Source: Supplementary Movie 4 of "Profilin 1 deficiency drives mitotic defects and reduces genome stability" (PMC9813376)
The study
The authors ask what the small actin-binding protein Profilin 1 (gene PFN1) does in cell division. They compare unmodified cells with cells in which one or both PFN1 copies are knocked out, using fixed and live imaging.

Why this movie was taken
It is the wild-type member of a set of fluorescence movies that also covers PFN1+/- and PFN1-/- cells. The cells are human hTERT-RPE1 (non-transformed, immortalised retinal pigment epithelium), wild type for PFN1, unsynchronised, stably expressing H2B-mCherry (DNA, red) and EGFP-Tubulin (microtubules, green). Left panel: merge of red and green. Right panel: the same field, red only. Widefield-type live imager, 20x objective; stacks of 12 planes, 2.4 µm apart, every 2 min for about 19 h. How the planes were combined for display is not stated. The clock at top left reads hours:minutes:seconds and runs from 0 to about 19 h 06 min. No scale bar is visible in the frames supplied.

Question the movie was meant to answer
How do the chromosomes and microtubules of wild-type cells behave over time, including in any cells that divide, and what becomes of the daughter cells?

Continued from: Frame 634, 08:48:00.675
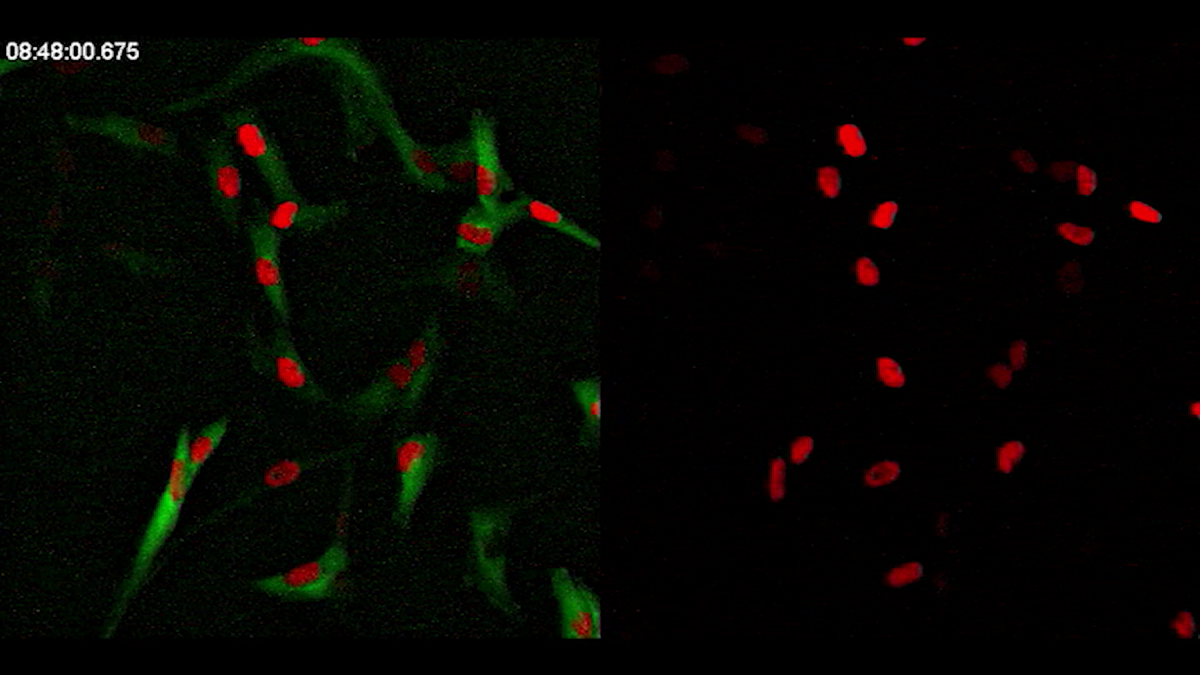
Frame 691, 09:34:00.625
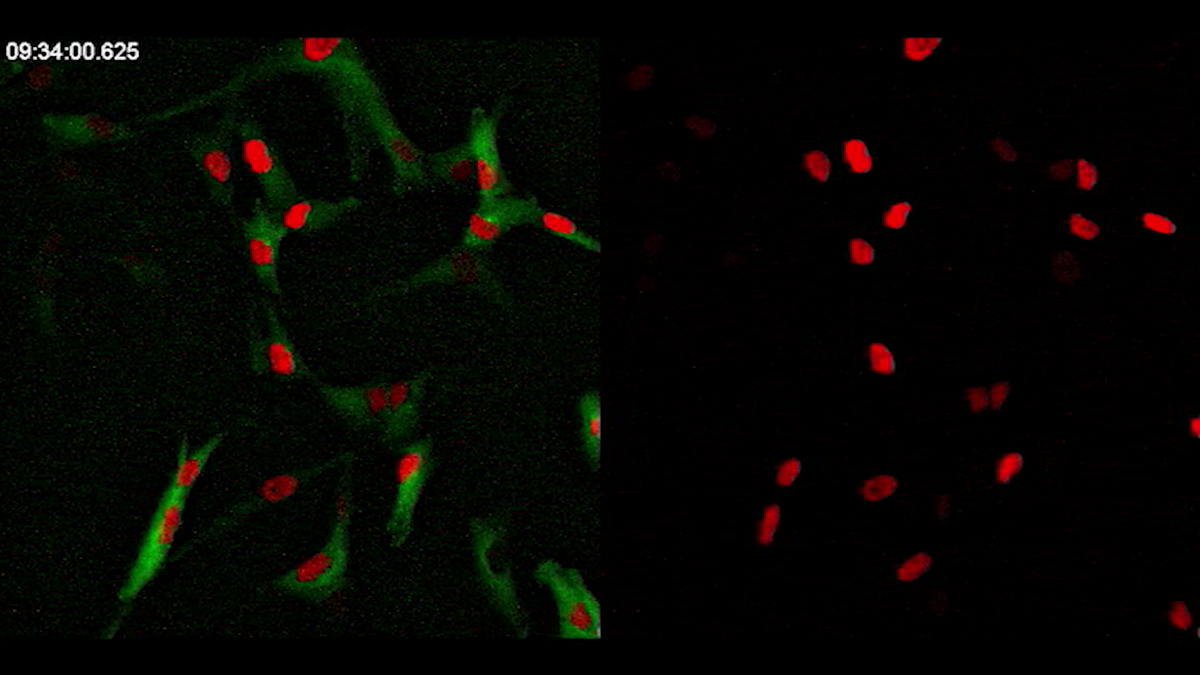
No cell visibly enters mitosis, so the population is again in interphase, migrating and reshaping. The two nuclei from the 05:00 anaphase come back together by 09:02, stay touching or overlapping while their shared axis turns from oblique to side by side, and show a narrow gap again by 09:34. They travel within a tubulin outline that broadens into a fan, but from about 09:00 its far side is notched into two lobes, one beside each nucleus. Two closely adjoining sisters therefore fit better than one binucleate cell, as in the 03:44 sisters, which are now clearly parted; a membrane marker would be needed to prove it.

At lower left, the nuclei of the forked pair slide apart along the long axis, becoming nearly end to end as the fork narrows. The dim cell below the right-hand cluster extends a long, tubulin-filled process into open space, while the tail linking two cells of the central chain thins. These moves probably reflect actin-driven protrusion and contractile retraction, with microtubules following the changing shape.

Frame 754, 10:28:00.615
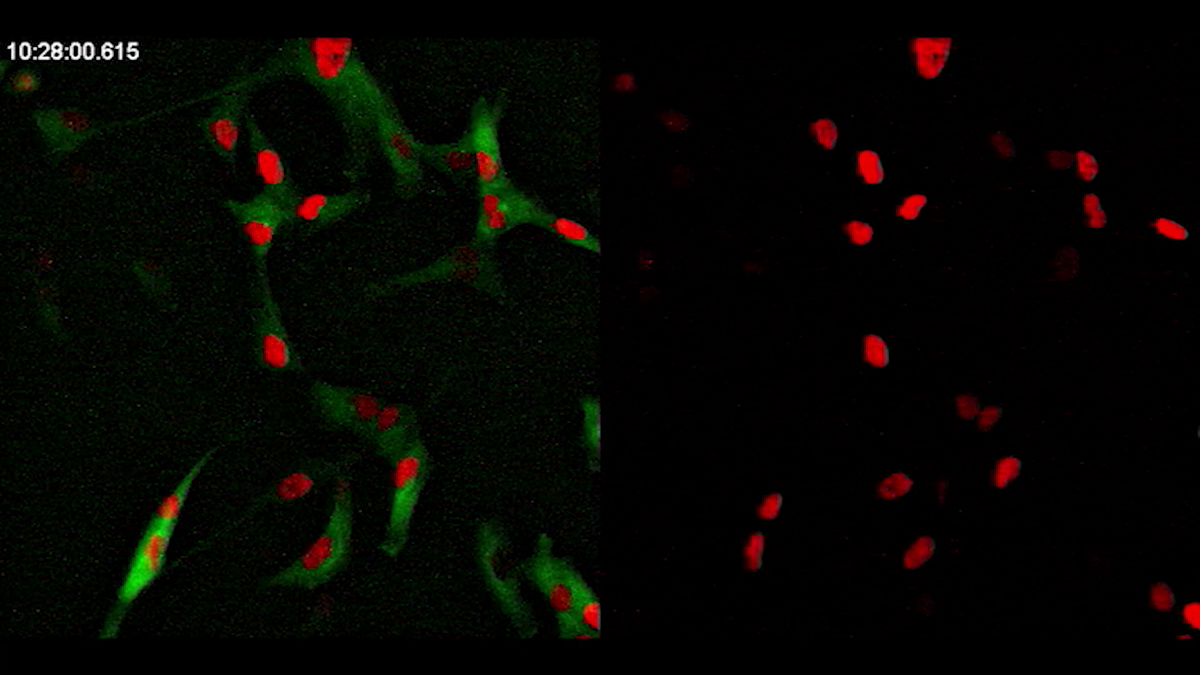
One cell now enters mitosis, while the rest of the population stays in interphase. The weakly labelled cell in the upper-left corner gathers its faint chromatin into a smaller, brighter mass by 10:18, and by 10:28 its tubulin is a compact, round body around it. This suggests condensation and rounding, probably driven by mitotic kinases and cortical actomyosin, but no plate is resolved yet.

In the right-hand cluster, one nucleus turns upright and develops a waist from about 09:52, while its cell stays spread. The nucleus is probably being deformed by cytoskeletal forces rather than dividing. A tubulin focus beside it by 10:28 may be a centrosome, so later mitotic entry is possible.

The nuclei from the 05:00 anaphase touch at 09:42, then tilt and remain close within an outline that has extended to the cell below. They are probably still two adjoining sisters, though the boundary between them is not resolved. At lower left, the fork collapses into one taper, and the central chain's link stretches thin as its upper cell moves away.

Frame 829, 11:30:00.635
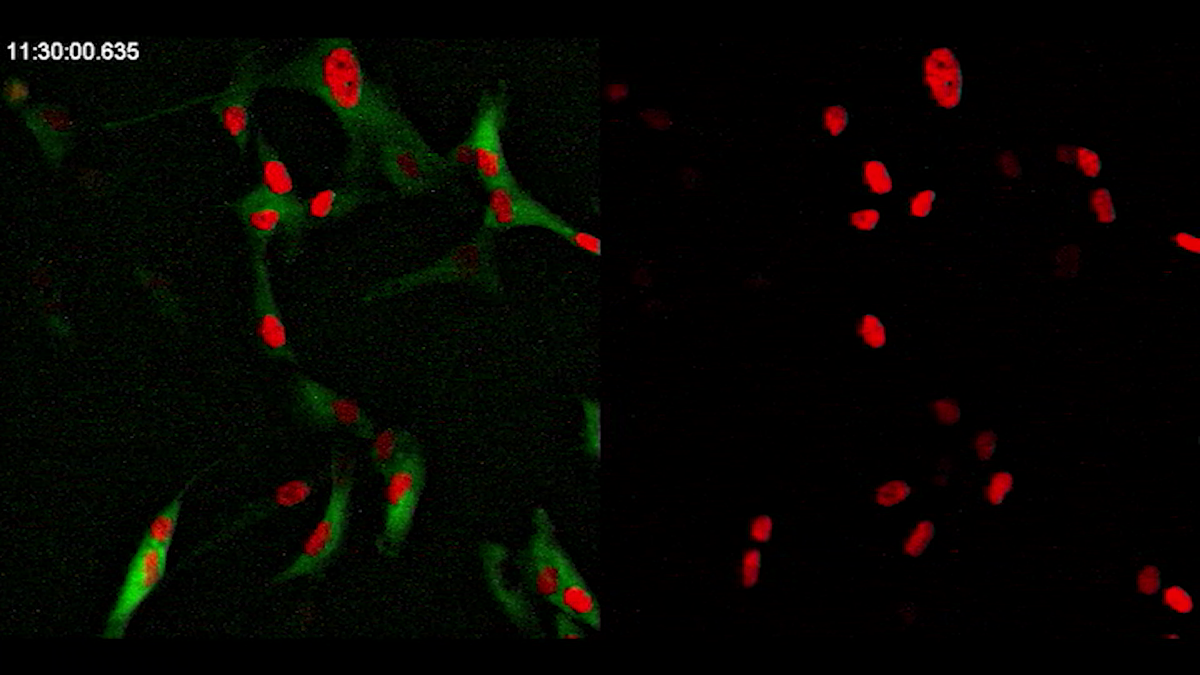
One cell stays in mitosis throughout this hour while the two nuclei from the 05:00 anaphase finally part. The upper-left corner cell remains round, with bright tubulin around one compact chromatin mass about twice as bright at its peak as before condensation. The mass is irregular and changes outline, with no stable plate until it begins to flatten into a bar near 11:25. Other cells here went from condensation to anaphase in about 20 to 35 minutes, so this one is delayed, probably because the spindle checkpoint still senses unattached chromosomes; cell death is possible but less likely while chromatin and body stay whole.

The 05:00 nuclei move steadily from nearly touching to well separated by 11:30, each in its own tubulin-filled body, with a narrow waist between and the lower one against the cell below. This strongly favours two adjoining sisters, although a shared cytoplasm being stretched is not excluded.

In the right-hand cluster, the waisted nucleus smooths while its cell stays spread, supporting reversible deformation. At the top, an unusually large nucleus with dark holes, probably nucleoli, moves fully into view; it may be polyploid or simply flattened.

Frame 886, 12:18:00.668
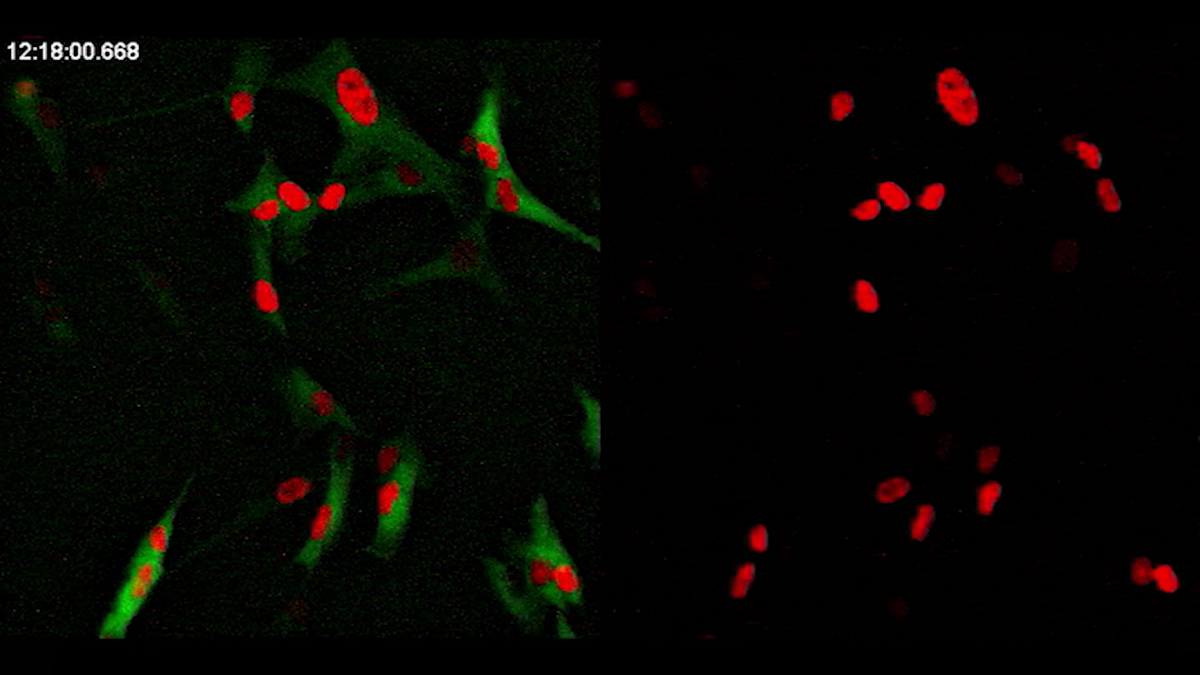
No new cell enters mitosis, but the delayed mitosis in the upper-left corner reaches what is probably metaphase. Its chromatin settles into a short bar, distinct by about 11:50 and held to 12:18, still wrapped in bright, compact tubulin. Alignment nearly two hours after rounding points to slow chromosome capture or attachment, with the spindle checkpoint holding back anaphase, rather than to death, in which fragmentation would be expected.

The two daughters of the 05:00 anaphase come apart. Their narrow tubulin-filled waist thins and is gone by about 12:02. The upper cell then moves away with its own tapering tail, while the lower stays beside its bright neighbour. They were most likely sisters that stayed close for seven hours. Abscission may have come well before this separation.

In the central chain, the lower cell is drawn up toward three gathering nuclei as its process shortens, probably by actomyosin contraction. A bright-nucleated cell leaves past the right edge. At lower right, two unequally labelled nuclei meet; this is an encounter, since no division preceded it here.

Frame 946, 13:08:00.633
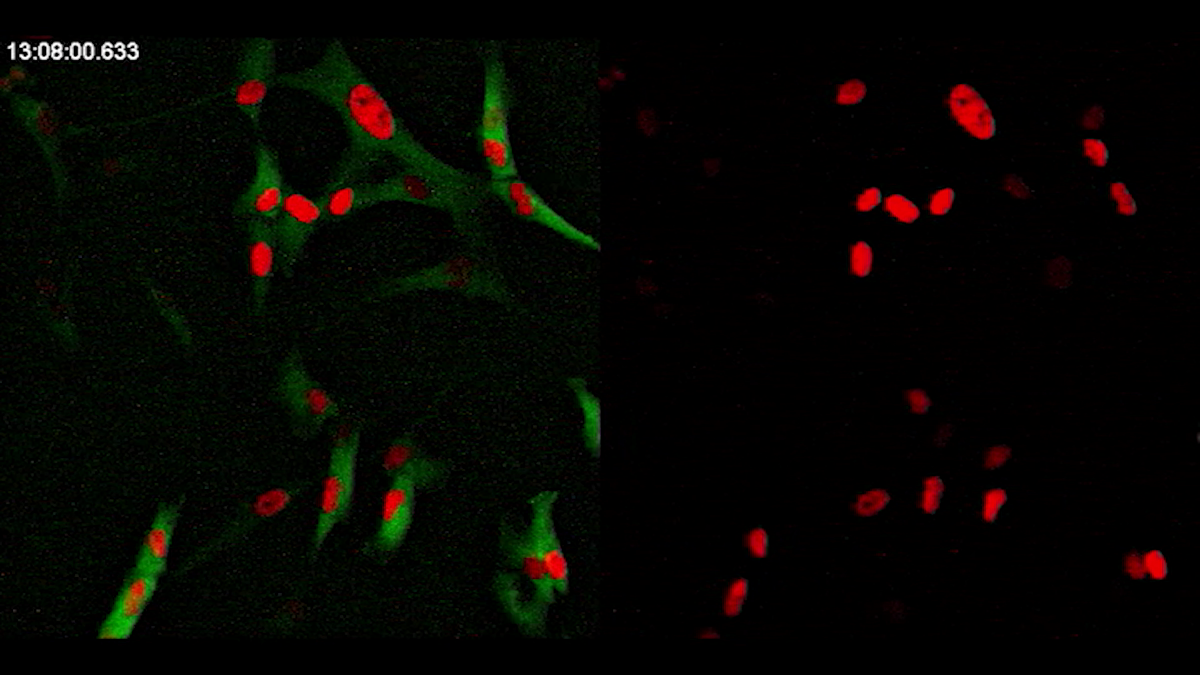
The delayed mitosis in the upper-left corner ends in chromosome segregation. Its chromatin bar turns at 12:24 and splits at 12:28 into two masses, which are well apart by 12:42 at opposite sides of the dividing body. That is about 2 h 10 min after condensation, against 20 to 35 minutes in other cells here. In RPE1 cells, mitoses of 60 to 150 minutes lengthen the following G1 (PMC12550545). One mass lies partly outside the field, so equal segregation cannot be judged.

In the central chain, the lower cell keeps moving up until its nucleus lies close below the left of the three gathered nuclei. Steady travel along a shortening process fits traction and actomyosin contraction, with the nucleus carried along.

In the right-hand cluster, the sisters of the first division, back in contact, become divided by a narrow tubulin-poor line, clear by about 12:42. This is probably their border coming into view as they slide. The lower nucleus is waisted again, favouring mechanical deformation over mitotic preparation. At lower right, a cell whose nucleus carries almost no H2B-mCherry, showing only as a dark hole in its tubulin, closes against the unequally labelled pair.

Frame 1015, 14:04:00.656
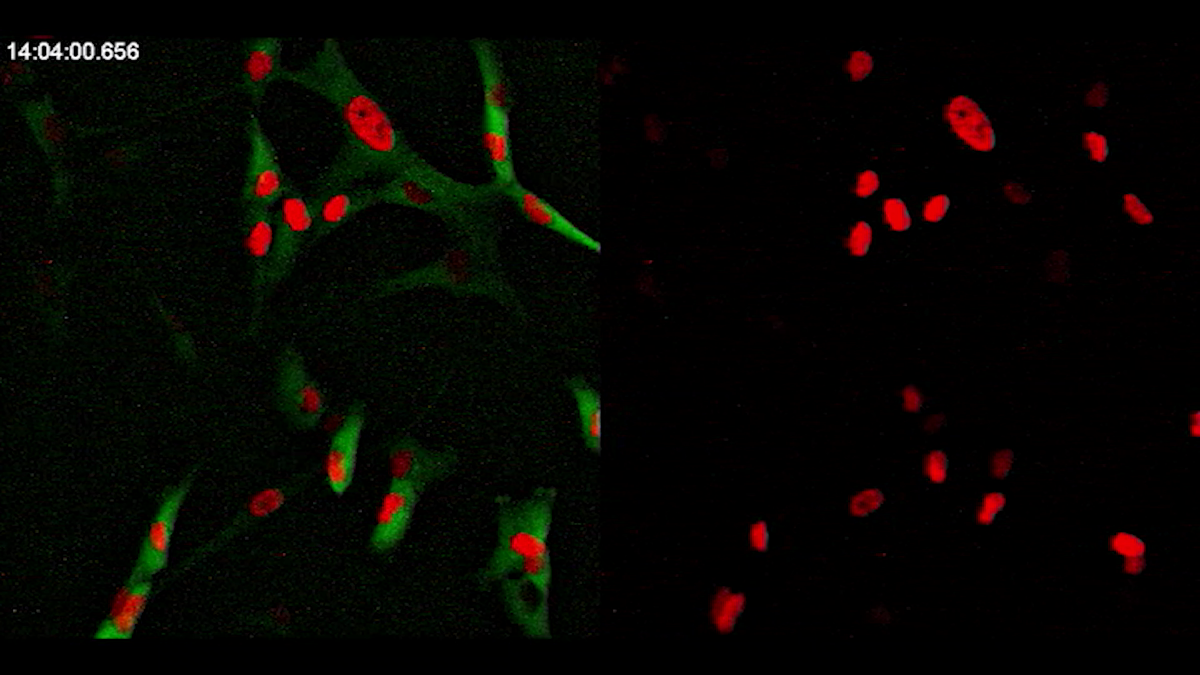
The corner daughters return to interphase while the rest of the population migrates and reorganises its contacts; no new plate forms. Their two chromatin masses come back close together, then dim and loosen by about 13:50 at the field edge.

In the lower middle, a slender cell draws in its trailing tail as its nucleus moves forward, leaving a shorter, blunt-ended body by 14:04. This fits rear detachment and actomyosin contraction. Early mitotic rounding is possible, but its nucleus is still oval.

In the right-hand cluster, the lower nucleus slides away along its process and its waist smooths, again supporting reversible mechanical deformation. In the central chain, the lower nucleus keeps advancing, but its left-hand neighbour moves up too, so the group shifts together.

At lower right, the unequally labelled nuclei rotate from side by side to one above the other. The round, tubulin-poor hole below them is the nucleus of the third, nearly H2B-negative cell, which presses against the pair. At lower left, another nucleus enters from the field edge and overlaps the lower of the pair; the larger mass at 14:04 is therefore probably an encounter. At the right edge, a bright nucleus comes partly into view.

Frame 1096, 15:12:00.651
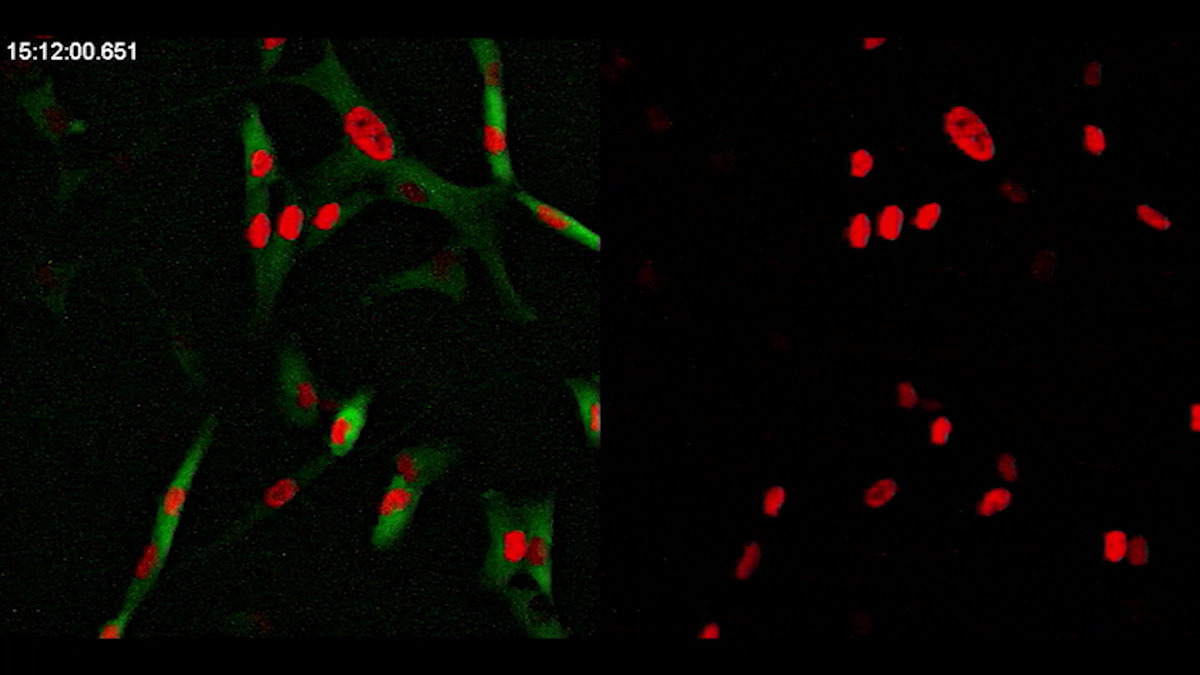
The population stays in interphase, with no plate or chromatin split, but the lower-middle cell that drew in its tail may now be approaching mitosis. It shortens further, moves up and gathers intense tubulin at one end of its nucleus from about 14:38, while the nucleus looks briefly notched and ends slightly smaller. A maturing centrosome in prophase would fit, but so would retraction followed by contact with neighbours, since the waisted nucleus earlier never divided.

At lower left, the large mass resolves into two nuclei by 14:18. The entering nucleus drops back toward the field edge as the original pair advances behind a lengthening taper, confirming an encounter rather than a division.

At lower right, the unequal nuclei return to side by side. A tubulin-poor cleft opens below them as the third, nearly H2B-negative cell begins to pull away downward, its dark nucleus still marking it out. In the central chain, three nuclei line up while the cell above draws away. To its right, a dim cell shortens, exposing a neighbour's long arm, probably as adhesions release and actomyosin contracts.

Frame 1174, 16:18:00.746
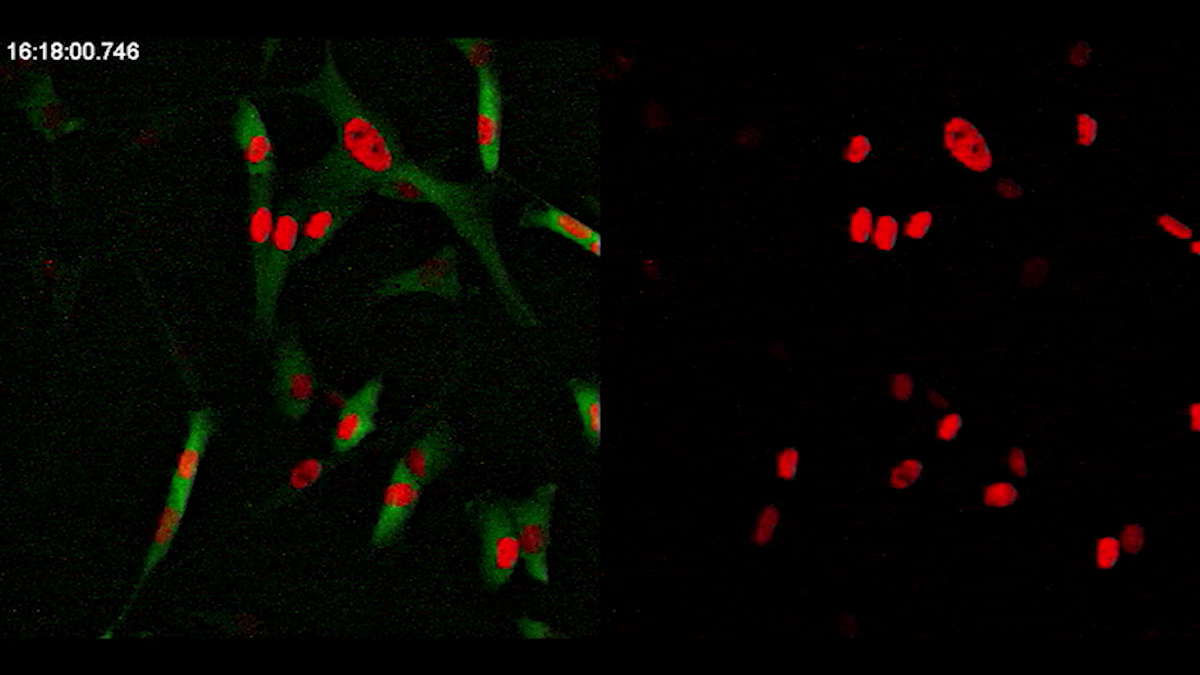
No cell visibly enters mitosis, and the lower-middle candidate turns back to spreading: its intense tubulin disperses by about 15:54, its body broadens and puts out corners, and its nucleus stays a smooth oval. My suggestion of prophase now looks unlikely; tail retraction had probably just bunched its microtubules. The slender cell below moves up toward it, its long trailing process fading from view as the rear is probably drawn in.

At lower left, the two nuclei advance together behind a broadening front while the rear thins to a long tail and the third nucleus leaves the field. This is polarised migration, probably driven by actin protrusion in front with adhesions holding the rear.

Contacts also loosen. At upper right, the two end-to-end cells, sisters from the first division that had come back into contact, part for a second time as the thread between them breaks by about 16:08 to 16:18, the departing one's end becoming blunt. At lower right, the nearly H2B-negative third cell detaches between about 15:52 and 16:05, leaving the labelled pair with two separate, tapered lower ends.

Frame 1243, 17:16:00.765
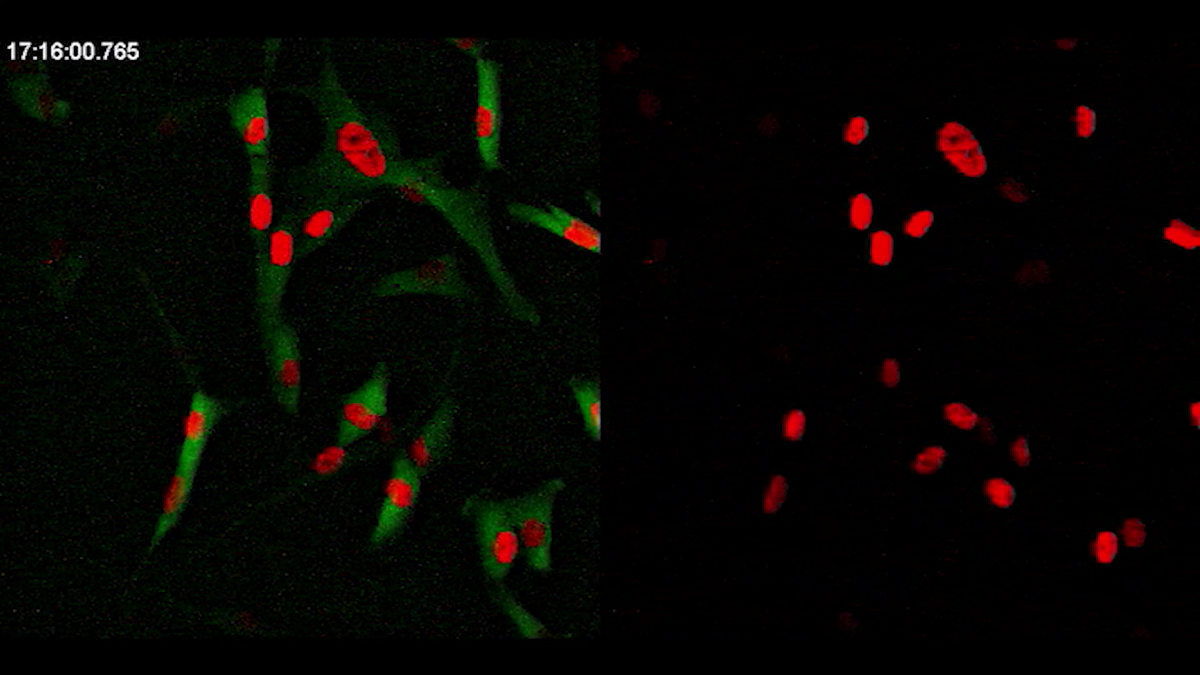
The population stays in interphase, with no plate or chromatin split, and migration continues to rearrange contacts. The lower-middle cell's nucleus turns through horizontal to the opposite slant, while a dim neighbour's nucleus approaches, overlaps its end around 16:48 to 16:56 and emerges on the far side. The briefly lengthened mass was therefore two cells crossing, and the rotation probably reflects cytoskeletal pulling or pushing on the nucleus. The slender cell's nucleus continues upward to lie just below it.

In the central chain, the middle nucleus slides steadily from beside its left neighbour to below it. The dim cell below narrows and rises until its tubulin meets the chain's descending process, probably forming a new contact rather than sharing cytoplasm.

At lower left, the long tail persists for most of the hour and is much shorter by 17:16, while the front and both nuclei advance gradually. Late rear retraction fits release of adhesions under actomyosin tension. At lower right, the nearly H2B-negative cell that had detached reaches up again, its process meeting the left-hand body by about 17:07.

